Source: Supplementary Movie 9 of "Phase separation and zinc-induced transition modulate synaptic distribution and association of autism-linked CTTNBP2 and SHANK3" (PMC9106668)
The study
The authors examine CTTNBP2, a neuron-specific, autism-linked protein found at dendritic spines. They ask how the protein assembles in cells and in solution, and whether zinc or autism-linked mutations affect its behaviour.

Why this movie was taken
It belongs to a set of FRAP (fluorescence recovery after photobleaching) recordings in COS1 cells, which lack endogenous CTTNBP2. The cell expresses wild-type CTTNBP2 tagged with GFP (green; brightness reports the amount of unbleached tagged protein). The paper calls the bright GFP accumulations condensates. Zinc sulphate (1 mM) was added to the medium 30 min before bleaching; companion movies show no treatment or 1 mM copper. Single-focal-plane confocal imaging at 37 °C. The methods give 15 scans, a 5 ms bleach pulse with a 488 nm laser on a small spot, then 385 images at 860 ms intervals; the file has 200 frames, so the real time per movie frame is uncertain. One panel, no printed clock. Scale bar 10 µm.

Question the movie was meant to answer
In a zinc-treated cell, what happens to the GFP signal in the bleached spot over time, compared with unbleached areas nearby?

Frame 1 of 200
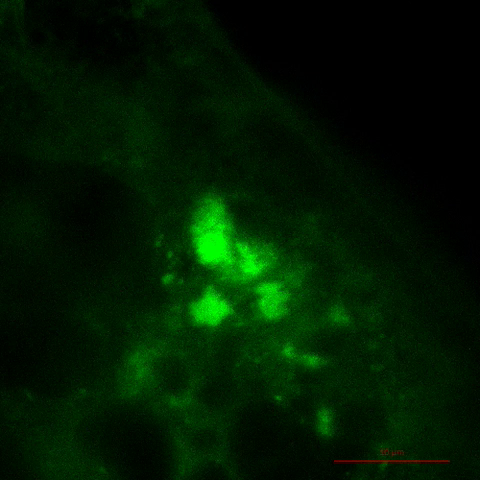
This COS1 cell makes CTTNBP2 only from the introduced gene, so the GFP signal shows how the tagged protein assembles without its usual partners at neuronal dendritic spines. From other work, CTTNBP2 self-associates through an N-terminal coiled coil, carries a long disordered region and binds cortactin; these multiple weak contacts can gather a protein into condensates. Zinc, which is released at many excitatory synapses, might add or strengthen such contacts.

Thirty minutes into zinc treatment, CTTNBP2 is already concentrated in a cluster of condensates about 2 to 6 µm across, with smaller puncta around them and a much dimmer pool in the cytoplasm. The large dark areas that exclude it are probably the nucleus and vacuoles. The condensates are lobed and angular rather than round, so surface tension has not smoothed them into drops; this could reflect a stiff, gel-like interior or attachment to the cytoskeleton, and shape alone cannot decide.

No condensate has an obvious bleached hole, so this is probably the pre-bleach state. The laser will destroy fluorescence in a small spot without removing protein. Refilling would mean CTTNBP2 molecules exchange with their surroundings; a lasting dark spot beside stable neighbours would mean they are held in place.

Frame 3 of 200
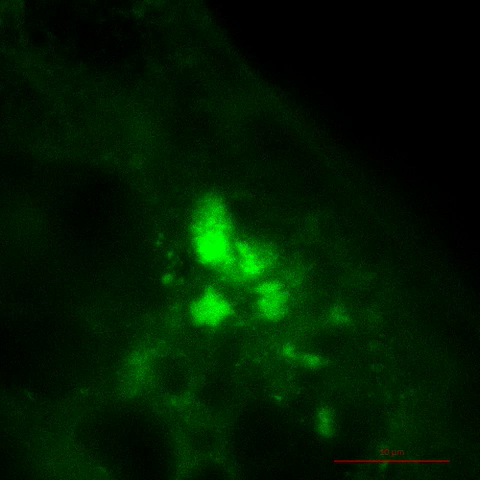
CTTNBP2 stays in the same condensates over these three frames. The star-shaped condensate and its larger neighbours keep their outlines and spacing, the small puncta beside them neither merge nor disperse, and the dim cytoplasmic pool is unchanged. No condensate has a dark spot yet, so the cell still appears to be in its pre-bleach state.

This steadiness gives a baseline, with no obvious fading from scanning alone, but it does not show that the molecules are fixed. A condensate can hold its size and brightness while CTTNBP2 enters and leaves at equal rates, because fluorescent molecules replacing one another look identical. Only bleaching one patch can separate such balanced exchange from a locked network. The lack of rounding or fusion fits either a stiff or an anchored condensate, but the interval is too short to favour one.

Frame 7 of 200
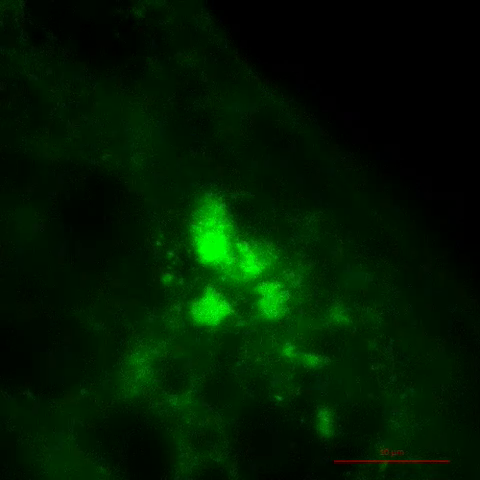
CTTNBP2 stays gathered in the same condensates, and the cell still looks unbleached: no condensate has gained a dark spot, and the small puncta beside the cluster neither join it nor disperse. The only hint of change is in the star-shaped condensate, where the notch between its two lower points looks shallower than before while its upper and side points persist. A little protein may have shifted at that edge, or the condensate may have tilted slightly through the thin focal plane. The change is close to the noise, so it is not evidence of liquid-like rounding.

The two closest large condensates also remain distinct rather than blending into one body. Freely flowing drops in contact would tend to fuse, but these may be separated by membrane or cytoskeleton, or may not truly touch. The baseline therefore holds, and how freely CTTNBP2 molecules move within the zinc-treated condensates remains untested.

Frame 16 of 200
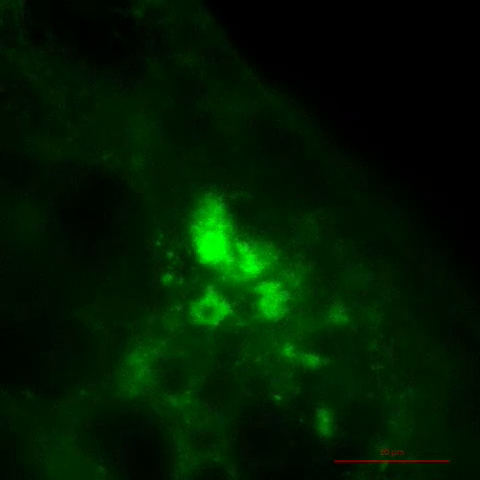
The test of CTTNBP2 mobility has now begun: between frames 15 and 16 the laser destroyed GFP fluorescence in the middle of the star-shaped condensate. The centre of the core falls to about half its earlier brightness, and the loss spreads over about 1.5 µm before it is halved. The condensate keeps its outline, so its protein is probably still in place but no longer visible. The fifteen steady frames before this match the 15 scans in the methods.

The hole is still distinct in this first bleached frame, so CTTNBP2 has not fully mixed across the condensate. Free GFP would refill such a spot within a small fraction of a second, so binding or crowding probably slows the tagged protein, although one frame cannot separate slow exchange from a locked network. The rim has also lost about 16% of its brightness, either because the beam's edges bleached it or because some bleached and unbleached molecules swapped quickly. Neighbouring condensates keep their brightness, so the loss is local and they can serve as controls.

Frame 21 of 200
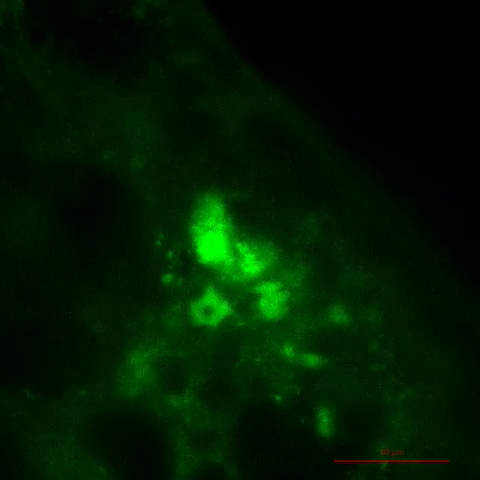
The bleached star has brightened a little in these five frames, more in its rim than in its core. The rim has climbed from about 84% to 89% of its earlier brightness, while the core remains near half, so most CTTNBP2 is not mixing freely through the zinc-treated condensate. The core has also become narrower, about 1.3 µm across where the loss is halved.

Two processes could brighten the rim this fast. A small mobile fraction of CTTNBP2 may have exchanged with unbleached protein from the cytoplasm or from above and below the focal plane. Alternatively, some GFP may have been darkened only temporarily; GFP is known to enter dark states that reverse within seconds (PMC4169462). One colour in one plane cannot separate these.

If each frame is one 860 ms scan, the core has lasted about 4 s, long enough for liquid-like mixing over 1 µm to blur it clearly. Most CTTNBP2 is therefore probably held by binding partners or a tight network, at least on this timescale. A zinc effect cannot be inferred without the untreated cell. The neighbouring condensates hold their shape and brightness, so neither the dark core nor the partial brightening is due to drift or general fading.

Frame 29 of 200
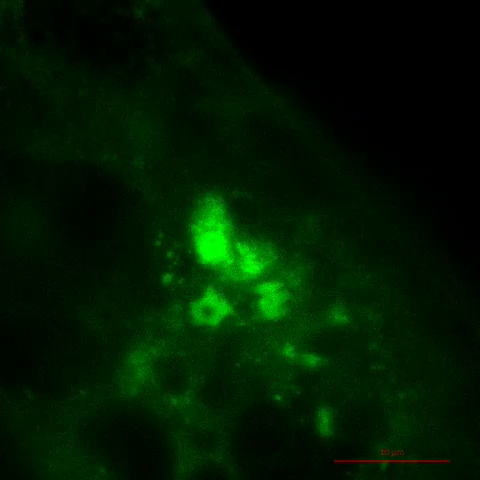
CTTNBP2 in the bleached condensate is now exchanging very little. The rim's quick brightening has levelled off near 90% of its earlier value. The core remains open and near half its earlier brightness; it has gained only a few per cent of the lost signal, and it is slightly narrower than eight frames earlier. If each frame is one 860 ms scan, the core has now lasted about 11 s.

Two routes could refill it. Mixing within the condensate would close the core from its edges while dimming the rim; binding of fresh molecules from the cytoplasm could brighten the whole core together. The rim has not dimmed, so large-scale mixing between rim and core is not visible. The small gain in the core could come from a minor mobile fraction or from GFP returning from a temporary dark state. Most molecules probably remain bound in the network for longer than this interval, although slow recovery is still possible.

The star's points and the unbleached neighbours persist, so the condensate's shape and protein arrangement both appear stable.

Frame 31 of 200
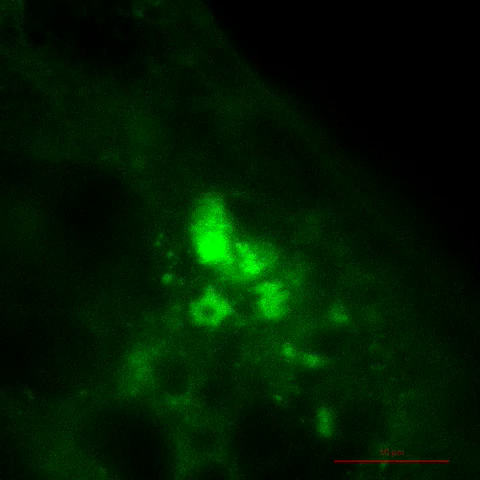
CTTNBP2 in the bleached condensate shows no measurable exchange over these two frames: the dark core persists inside its bright rim, and the star's points and the unbleached neighbours hold their positions. The core looks slightly broader and more diffuse at its edge than at frame 29. Spreading of bleached molecules into the rim could do that, but so could the change in grain that affects the whole image in this frame, including the cytoplasm, so I do not count it as movement of protein.

If each frame is one 860 ms scan, the core is now about 13 s old. The added interval is too short to tell very slow exchange from a locked network. It only extends the time for which most CTTNBP2 molecules probably stay bound near where they were bleached.

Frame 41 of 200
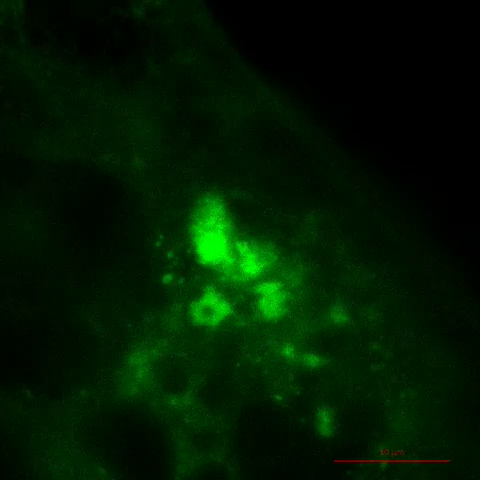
CTTNBP2 in the bleached condensate remains largely held in place. The core is still clearly darker than its rim, with no steady filling across these ten frames. It looks slightly narrower at the end, but by no more than the flicker between frames. The broader, softer edge at frame 31 has not developed further, which supports reading it as noise.

If each frame is one 860 ms scan, the core has now lasted about 21 s. For a spot about 1 µm wide, that suggests effective diffusion no faster than roughly 0.01 µm²/s, thousands of times slower than free GFP in cytoplasm. Crowding alone would hardly slow the protein this much, so CTTNBP2 is probably held by many simultaneous contacts, with itself or with anchored partners such as cortactin on actin. The dim cytoplasmic pool around the condensate has not visibly refilled it either, so bound molecules probably release slowly. The unbleached neighbours keep their shape and brightness.

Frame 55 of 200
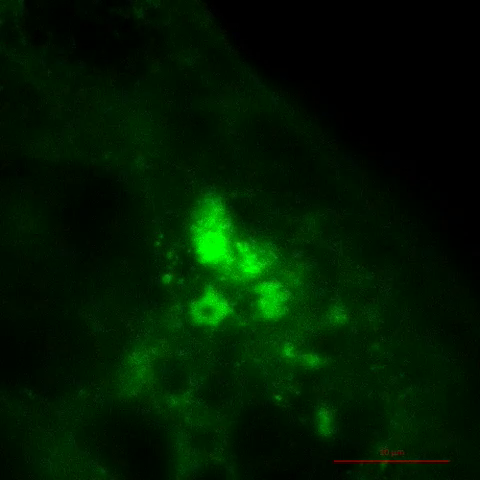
CTTNBP2 in the bleached condensate is still not visibly exchanging. The core is as dark and about as wide as 14 frames earlier: it has neither kept closing nor reopened, and its centre has regained only about a tenth of the lost signal since the bleach. If each frame is one 860 ms scan, the core is now about 34 s old.

The rim stays bright and sharply separated from the core, so unbleached molecules are not visibly moving inward and bleached ones are not visibly diluting the rim. I earlier took the lack of refilling to mean slow release, but that is not the only reading: a molecule that lets go could be recaptured by nearby binding sites before it travels far. Either way, the network probably has many contacts per molecule.

The star's points have not rounded and the neighbouring condensates keep their shape and brightness, which fits a gel-like or anchored assembly better than a freely flowing drop. Whether zinc causes this holding still needs the untreated cell.

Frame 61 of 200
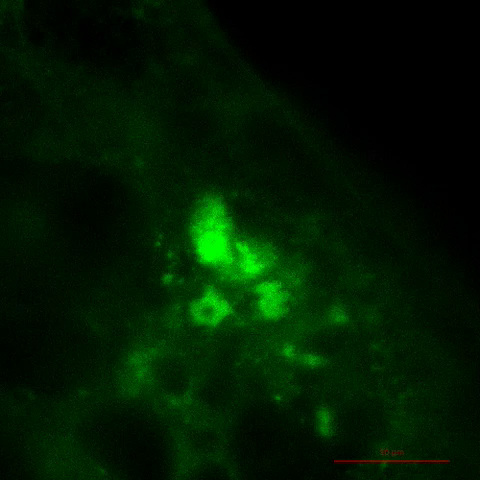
CTTNBP2 in the bleached condensate stays held in place, with no visible exchange over these six frames. The core remains about as dark and wide inside its bright rim, and the star's points and the unbleached neighbours keep their outlines. The rim looks slightly dimmer and patchier at the end, but the image is grainier there too, so this does not show bleached molecules spreading outward. If each frame is one 860 ms scan, the core is now about 39 s old.

The lasting core shows that most of the tagged protein is retained, but not how. My earlier inference of many contacts per molecule was too specific, because a few strong, long-lived bonds, including any that zinc might bridge, would look the same. A small mobile fraction could also have exchanged before the first post-bleach scan and been missed, so this slow behaviour describes the majority of molecules rather than all of them.

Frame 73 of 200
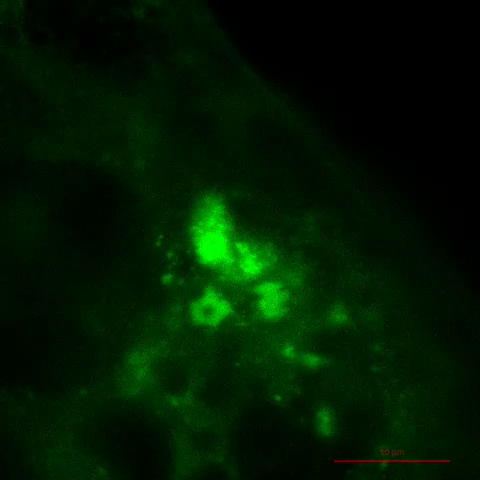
CTTNBP2 in the bleached condensate still shows no clear exchange. The core remains dark inside its rim and is at most marginally narrower than twelve frames earlier, a difference within the flicker. If each frame is one 860 ms scan, the core is now about 49 s old. The rim looks even again, so its patchiness at frame 61 was noise rather than bleached protein spreading outward.

Scanning itself could hide a slow recovery by bleaching molecules as they arrive, but the neighbouring condensates have dimmed by no more than about 1%, so this loss is probably small. The rim also still holds plenty of fluorescent CTTNBP2 right beside the core, so a shortage of unbleached molecules cannot explain the lack of filling. Retention within the network remains the likeliest cause, though the laser pulse might have cross-linked some protein locally.

A faint streak of CTTNBP2 lies in the cytoplasm between the star and its neighbour. It was already there before the bleach, in the same place and about as bright, so it is a standing structure and not protein leaving or joining the star.

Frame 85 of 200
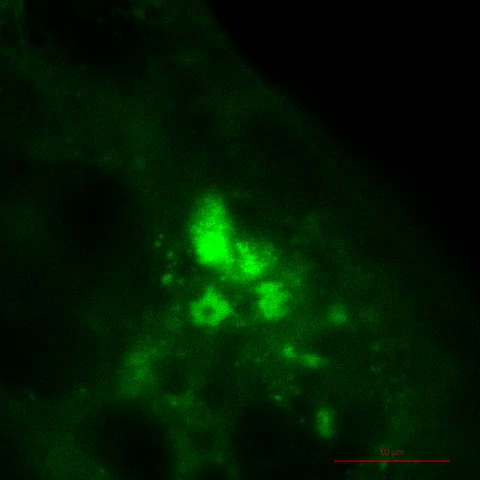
CTTNBP2 in the bleached condensate still shows no clear exchange. The core stays about as dark and wide as twelve frames earlier, with no consistent filling from its edge or across its middle. If each frame is one 860 ms scan, the core is now about 59 s old, which lowers the likely limit on effective diffusion to a few thousandths of a µm²/s.

The bleached patch also acts as a mark on the protein itself. It has stayed in the same place relative to the star's points without stretching or drifting, so the condensate shows no internal flow. The points have not turned either, which fits an anchored assembly, although crowded cytoplasm alone could prevent a body this size from rotating noticeably in a minute.

The faint streak beside the star also stays in place at about the same brightness, and the unbleached neighbours keep their shape and brightness, so the restraint is not confined to the bleached body.

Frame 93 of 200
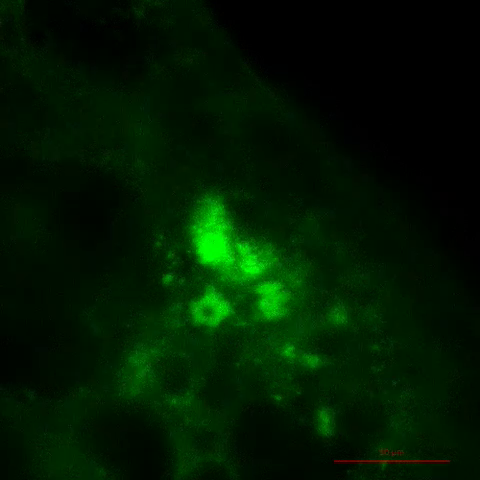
CTTNBP2 in the bleached condensate remains held in place, with no measurable exchange over these eight frames. The core is as dark and about as wide as before, and its rim still holds abundant fluorescent protein. If each frame is one 860 ms scan, the core is now about 66 s old. The star's upper point looks a little dimmer and blunter, but this is within the flicker and does not show the condensate relaxing toward a round drop.

The faint streak between the star and its neighbour is slightly brighter than eight frames earlier and has not moved. It may be a thin strand of CTTNBP2 along a cytoskeletal filament, since the protein binds microtubules as well as cortactin (PMC7654188), and a small change in focus could account for its brightness. With no actin or microtubule label this is a guess, and the strand does not visibly feed protein into the core.

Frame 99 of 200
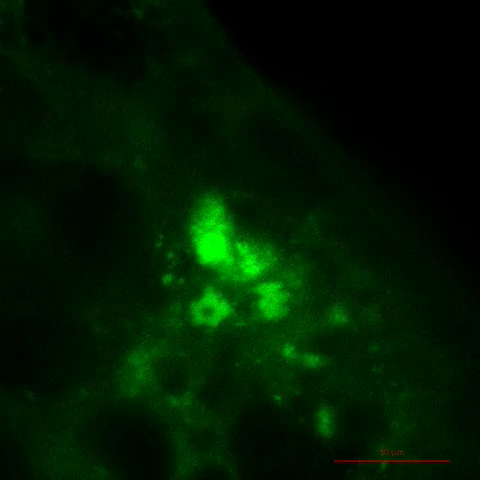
CTTNBP2 in the bleached condensate remains held in place over these six frames. The core is still clearly darker than its rim. It looks slightly wider and a little less deep at the end, but both differences are within the flicker, so they show neither outward spreading of bleached molecules nor arrival of fresh ones. If each frame is one 860 ms scan, the core is now about 71 s old, only 5 s more than before, so the limit on exchange barely tightens.

The star's upper point is bright again, so its dimmer, blunter look at frame 93 was noise rather than loss of protein. The faint strand between the star and its neighbour keeps its place and brightness, as expected of a standing CTTNBP2 structure, though whether it follows a cytoskeletal filament is still a guess. The unbleached condensates hold their shape and brightness.

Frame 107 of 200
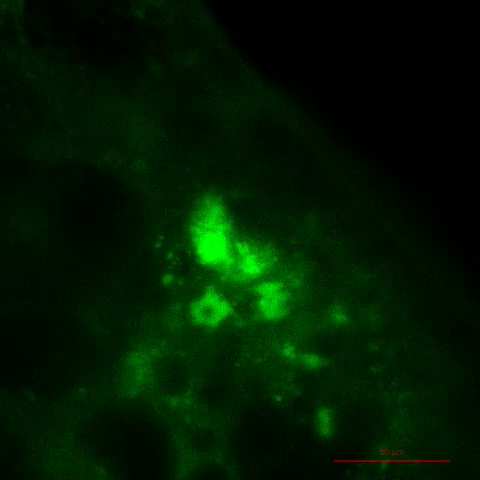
CTTNBP2 in the bleached condensate remains held in place, with no progressive exchange over these eight frames. The core looks slightly smaller and softer-edged at the end, but its size wavers by about as much between neighbouring frames, so this is not yet recovery. If each frame is one 860 ms scan, the core is now about 78 s old.

The core is dim rather than black, at about half its brightness before the bleach. That residual signal could come from molecules that escaped the laser, light from the condensate above and below the focal plane, or a small mobile fraction that exchanged early. Because it has not clearly grown, none of these shows that the bound majority is being replaced.

The strand beside the star keeps its place and brightness, its grainier look here being noise. The star and its unbleached neighbours keep their shapes, so the assembly still behaves as gel-like or anchored.

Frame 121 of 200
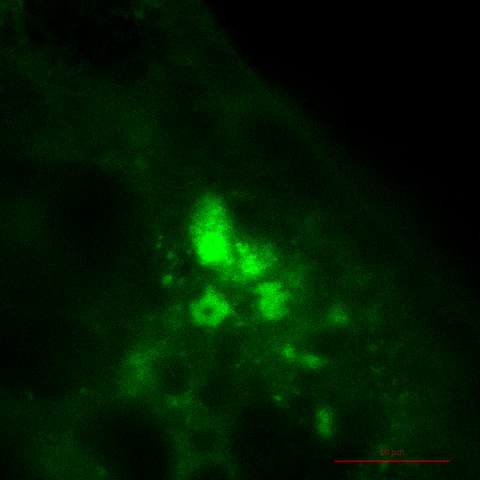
CTTNBP2 in the bleached condensate still does not refill the core over these 14 frames. The core's lower edge and dark centre are at least as distinct as before, so the softer edge at frame 107 was flicker rather than early recovery. If each frame is one 860 ms scan, the core is now about 90 s old.

An unbleached neighbour may show the same lack of mixing. The largest condensate keeps a very bright lower part joined to a dimmer, grainier upper part, and the two do not even out. In a freely mixing drop, such a difference in CTTNBP2 concentration should disappear. The laser did not target this condensate, so local damage by the pulse could not explain the pattern there. It is weaker evidence than the core, however, because the brighter part may simply be thicker, or may be a separate body pressed against the other, and steady brightness cannot rule out balanced exchange.

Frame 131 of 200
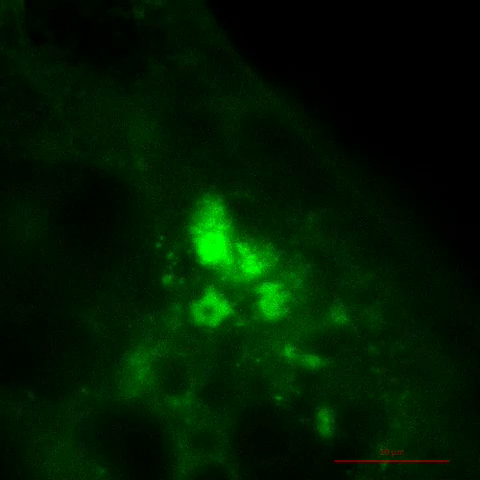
CTTNBP2 in the bleached condensate remains held in place, with no progressive refilling over these ten frames. The core looks rounder and its edge more gradual at the end, but its outline varies this much between neighbouring frames and its centre stays distinctly darker than the rim, so this is not clear exchange. If each frame is one 860 ms scan, the core is now about 99 s old.

The star's points and the unbleached neighbours also keep their forms, including the very bright lower part of the largest condensate, so neither internal mixing nor fusion is visible.

In neurons, CTTNBP2 is reported to limit cortactin's mobility and help keep it in dendritic spines. A scaffold whose own molecules exchange this slowly could suit that role by offering long-lasting binding sites. That link is a guess, because this is an overexpressed protein in a non-neuronal cell given a high dose of zinc, and cortactin is not labelled.

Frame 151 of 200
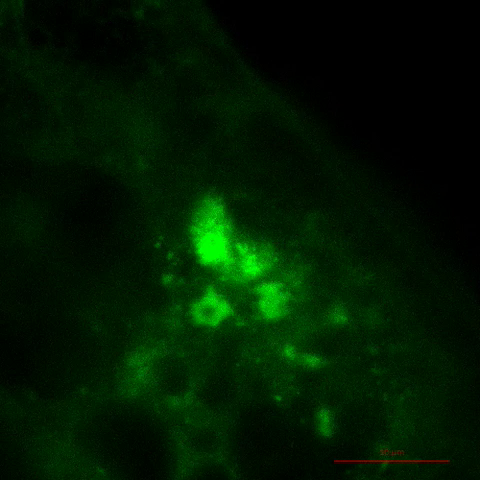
CTTNBP2 in the bleached condensate remains held in place, with no progressive exchange over these 20 frames. The core stays dark inside its bright rim, and the rounder, softer outline at frame 131 did not persist, so it was flicker rather than the start of refilling. If each frame is one 860 ms scan, the core is now almost two minutes old, so slow exchange would have to take minutes or longer to replace most of the bound molecules.

The small CTTNBP2 puncta beside the largest condensate add a clue about anchoring. They keep the same arrangement through this interval, although bodies this small would usually jostle visibly in open cytoplasm over about 17 s. Something probably tethers or cages them, perhaps cortical actin through cortactin, or membranes between the vacuoles. The same restraint could keep the larger condensates from meeting and fusing, so their separateness alone is not proof of a stiff interior; the unfilled core is the stronger evidence.

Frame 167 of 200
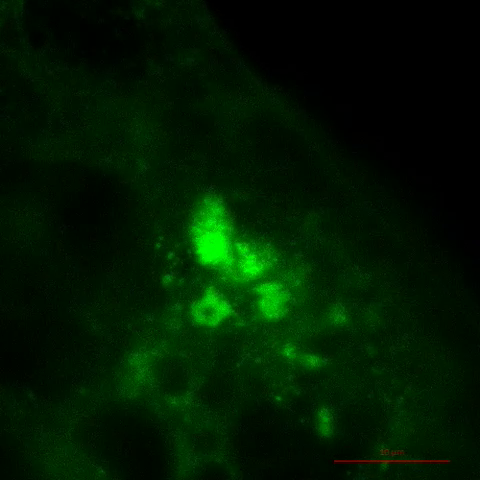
CTTNBP2 in the bleached condensate remains held in place, with no progressive refilling over these 16 frames. The core is still distinctly darker than its rim, and small changes in its width come and go. The star's lower edge looks smoother at the end, but its points vary this much with flicker, so this is not rounding.

The bleach came after 15 frames, matching the 15 planned scans, so the file probably shows every scan but only the first half of the planned recording. The core would then be about 130 s old, and slower turnover could still appear later.

The thin strand beside the star stays in the same place throughout. It may be CTTNBP2 linked to the star or bound along a filament, but it brings no visible refilling. The unbleached neighbours and small puncta also keep their arrangement, consistent with a stable, restrained assembly.

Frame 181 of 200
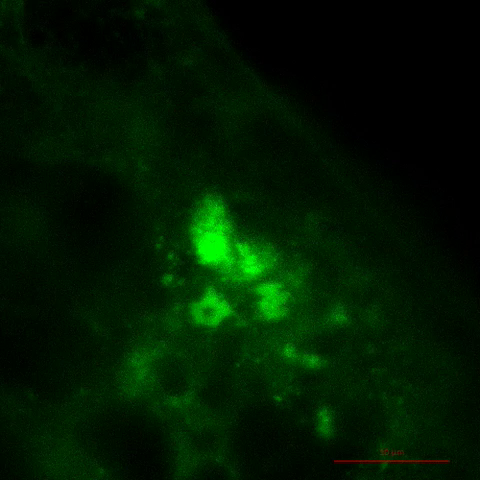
CTTNBP2 in the bleached condensate remains held in place over these 14 frames. The core keeps its width, about 1.2 µm where the loss is halved, and stays distinctly darker than its rim, with only passing differences in edge and depth. If each frame is one 860 ms scan, it has lasted about 142 s.

This helps with the question left open by the steady baseline: did constant size and brightness hide rapid, balanced exchange? For most molecules in the interior of this condensate, that now looks unlikely, because such exchange would have replaced the bleached ones. The spot tests the interior rather than the surface, however, so the rim could still trade molecules with the cytoplasmic pool unnoticed; the rim's quick partial brightening just after the bleach leaves that open.

The star, its thin strand, the neighbouring condensates and the small puncta keep their arrangement. Whether zinc itself bridges the proteins cannot be read here; removing it with a chelator, or comparing untreated cells, could test that.

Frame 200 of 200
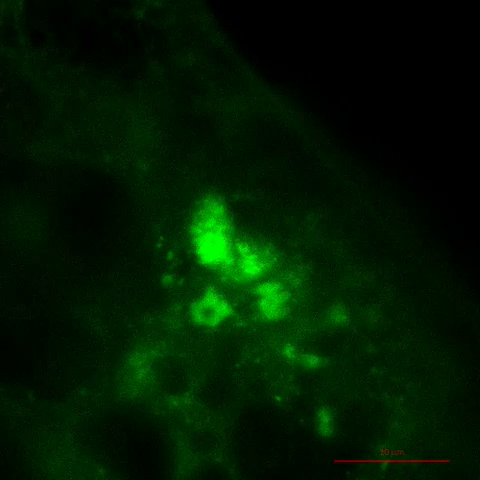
CTTNBP2 in the bleached condensate remains held in place to the end of the movie. The core is still distinctly darker than its rim; its softer, more graded edge in the last frame is within the flicker and does not show exchange. If each frame is one 860 ms scan, most of the bleached protein has gone unreplaced for about 158 s, although slower turnover could appear after the movie ends.

The unbleached neighbours stay bright and keep their shapes, so the lasting loss is local. Together, the unfilled core, the star's unrelaxed points and the lack of fusion fit a gel-like or solid-like CTTNBP2 network better than a liquid drop. Anchoring could explain the shapes and separateness, but the core also requires that molecules inside stay bound or are quickly recaptured.

Zinc may strengthen those contacts, but this cell alone cannot show that: high expression could produce the same state, so the untreated and copper-treated cells are the needed comparison.

